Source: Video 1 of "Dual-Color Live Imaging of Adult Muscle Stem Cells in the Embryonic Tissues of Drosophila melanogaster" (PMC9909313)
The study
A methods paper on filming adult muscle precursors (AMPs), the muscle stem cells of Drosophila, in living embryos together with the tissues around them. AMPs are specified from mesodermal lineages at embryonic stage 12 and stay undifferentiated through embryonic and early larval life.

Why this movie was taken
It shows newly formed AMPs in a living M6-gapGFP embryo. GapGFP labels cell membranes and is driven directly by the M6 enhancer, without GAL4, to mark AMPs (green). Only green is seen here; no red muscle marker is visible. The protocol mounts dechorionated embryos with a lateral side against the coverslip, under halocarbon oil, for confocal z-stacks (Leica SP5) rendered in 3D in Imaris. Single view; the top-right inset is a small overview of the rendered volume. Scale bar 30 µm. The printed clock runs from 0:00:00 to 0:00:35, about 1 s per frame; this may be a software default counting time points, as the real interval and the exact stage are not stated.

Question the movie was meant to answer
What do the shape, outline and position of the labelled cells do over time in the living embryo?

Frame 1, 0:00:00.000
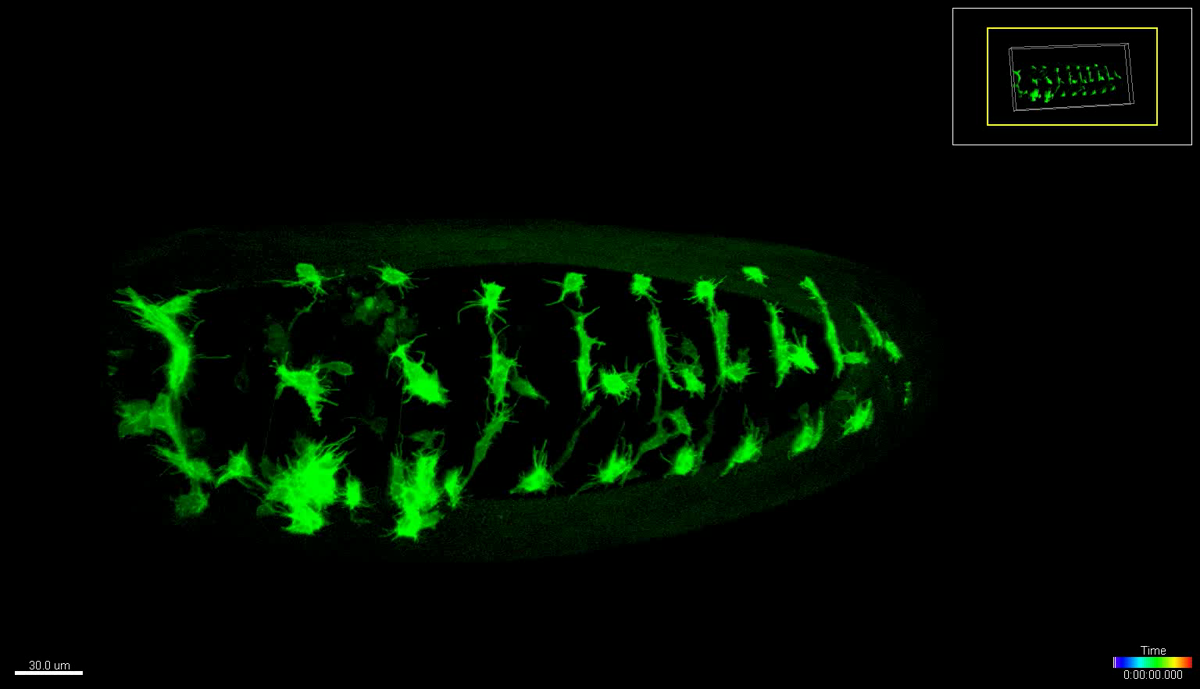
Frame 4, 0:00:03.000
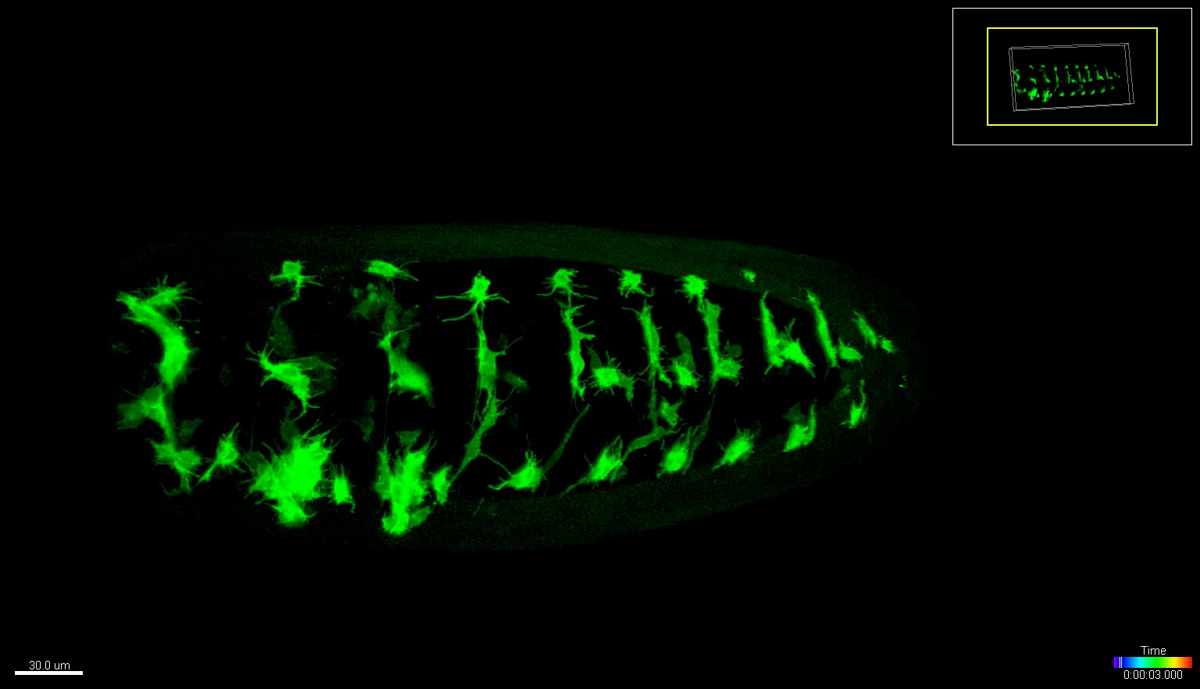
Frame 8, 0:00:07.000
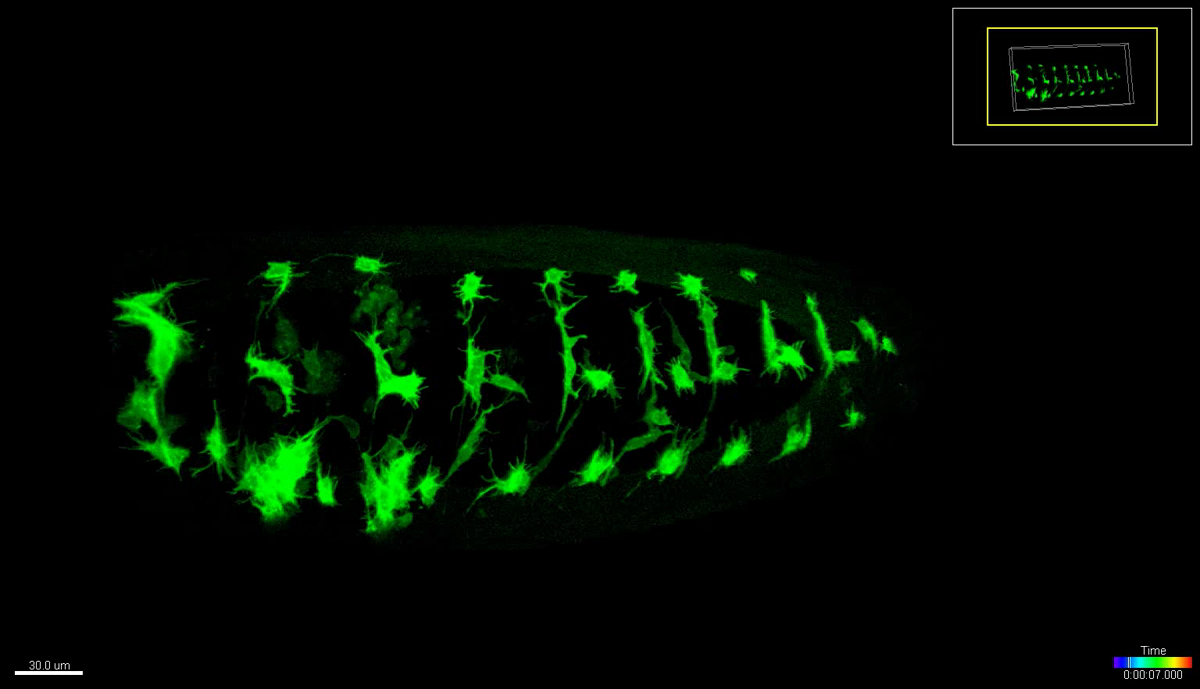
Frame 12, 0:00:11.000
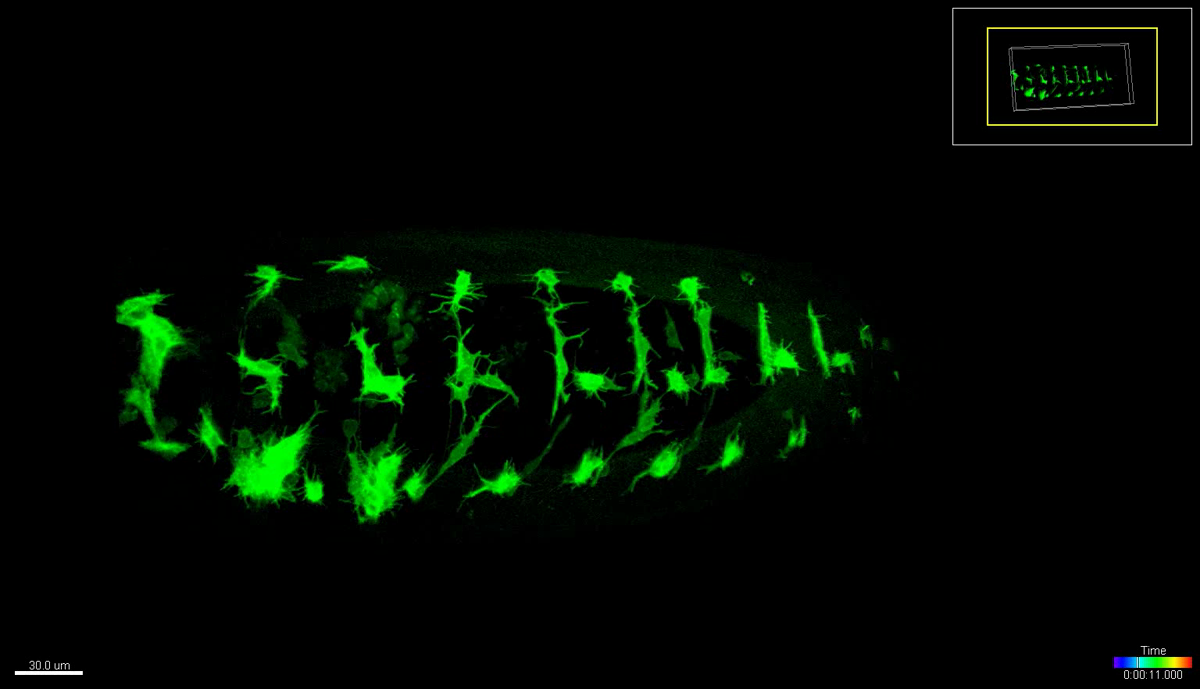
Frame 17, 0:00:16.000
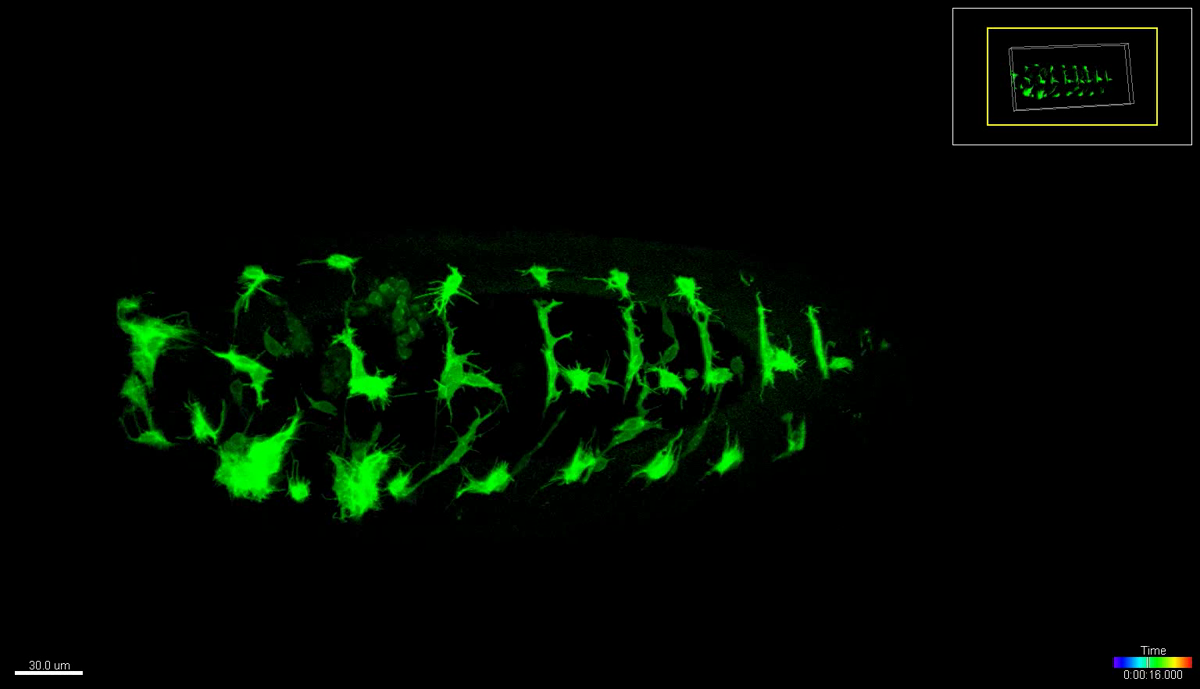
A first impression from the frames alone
The cross-segment spindle tilts, lengthens and thins like a stretched tether. Seen: the spindle is steep at the start, runs at roughly a diagonal near frame 12, and lies at a shallow angle by frames 25-36. Its ventral end stays beside the posterior thoracic cluster and becomes a thin thread. The thoracic end moves headward further than the abdominal groups. The notes report the persistent ventral tether but not the progressive rotation. Inference: the ventral end is adhesively anchored across a segment boundary and differential tissue movement pulls the cell, making it an internal strain gauge. Its dorsal end repeatedly loses contacts, so the two ends may differ in adhesion. Active elongation or guidance along a nerve would look similar.

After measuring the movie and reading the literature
Embryonic spindle cell tips over, one end held
In one living fly embryo, a spindle-shaped cell keeps one end beside a muscle stem cell while it swings from steep to nearly flat and gets longer, by more than the movement of the surrounding labelled cells predicts; what drives this was not tested.

What cannot be tested comes first: this movie has no depth, no second label and no cutting experiment, so neither the force on the cell nor its identity is established. It is one embryo, with hand-seeded traces and an unknown frame interval.

The first reader saw a spindle cell tip over, lengthen and thin. For that cell, in the first abdominal segment, it is true. Its chord falls from 57±3° to 23±2°. Its traced length grows from 34 to 48 µm by frame 24, then sits at 42-46 µm while rotation continues. Only the ventral thread thins, to about 1.4 µm, near resolution; the body stays 5.9 µm wide. The ventral end stays beside a small bright knot next to the thoracic cluster.

Tilting is seen in 2 of 3 measured spindles. The second segment's cell tips from about 54° to 29°; the third does not tip, and by its chord it becomes slightly steeper.

The reader proposed a tether stretched by its anchors. The thoracic side does move further headward. But for the first cell, a deformation fitted to five neighbouring landmarks predicts an end angle of 51° (47-56° when any landmark is left out) and a length of about 35-36 µm, against 23° and 46 µm measured. Its body ends 14-19 µm rearward of the prediction. The body moves headward less than 5 of 6 abdominal landmarks; the sixth, far behind, moves less. The body shift is clear in this one cell, absent in the third segment and not established in the second.

The dorsal filament is lost between frames 24 and 25. The body does not clearly recoil: its distance from the knot goes 34.9, 34.4, 35.7 µm over frames 24-26. Against my reading, traced length falls from 47.9 to 45.0 µm over the same frames, so the dorsal part may retract or relax. A weaker version, in which the moving knot draws out the ventral process, remains possible.

I infer ordinary repositioning of a bipolar myogenic cell, one end holding and the other searching. The source paper does not report it; its Figure 1 shows similar dim oblique spindles overlapping muscle label, without comment. The nearest paper opened, PMC4749548, uses the same line and describes elongating precursors linked by long processes along nerves. Muscle work describes bipolar elongation with filopodia and muscles with one static end. What is left as new is a measured tilt of such a spindle against landmarks, in 2 of 3 cells, with a body shift in one.

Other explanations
1. Passive tether or strain gauge between two anchor groups (about 15%). For: ventral end persists, thread thins, K1-V2 spacing grows 37.9→47.2 µm, and length drops 47.9→45.0 µm around dorsal release. Against: anchor movement predicts little of the A1 change, rotation outlasts lengthening, no clear body recoil. A weaker form, K1 drawing the ventral process headward, survives and is compatible with the best explanation. Laser cutting not possible.
2. Guidance along a peripheral nerve (about 20%, may combine). For: PMC4749548 reports long AMP processes along PNS nerves. Untested: no nerve label.
3. Embryo roll, projection or flow of another layer (about 10%). For: rendered volume, no z. Against: small vertical landmark shifts, neighbouring A3 keeps its angle. Layer-specific flow remains open.
4. Bleaching or display: thread intensity falls 94→78, which may exaggerate thinning but cannot rotate the cell.

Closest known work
Nearest: PMC4749548 (passages opened), same m6-gapGFP line. Same: AMPs elongate from stage 12 to 15, form long interconnecting processes that follow PNS nerves, and show filopodia dynamics in a 1-min, 35-min time-lapse. Its figures and videos could not be opened here. Left as new: the measured tilt of an oblique spindle against landmarks.
PMC7431191 (passages opened): founder migration, then bipolar elongation with filopodia at both ends at stages 13-15, and DA3 live imaging. Same kind of behaviour, different muscle and marker.
PMC8762229 (passages opened): VL1 muscle extends forward while its posterior end stays. Same one-end-fixed logic, different muscle and direction.
PMC6127725 (passages opened): LT myotube filopodia suppressed by integrin signalling at attachment; relevant to unequal ends.
Figeac et al. 2010 not found as open text.

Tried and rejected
My first draft said the A1 body lagged every tracked neighbour; adding V4 (19.6 µm against 23.1) disproved that, so it now reads 5 of 6. My suggestion of an anterior-to-posterior order was dropped: 3 cells cannot support it. The A2 body position at f36 was rejected as a measurement failure. Automated tracking of the A2 dorsolateral cell jumped to L2 and was not used. Purely passive affine strain fails for A1 and A2 but that test samples only the labelled cells. Named muscle identities (LO1, VA3) considered, not asserted. The real time base was not recovered; the companion paper's 1-min interval is only a resemblance.

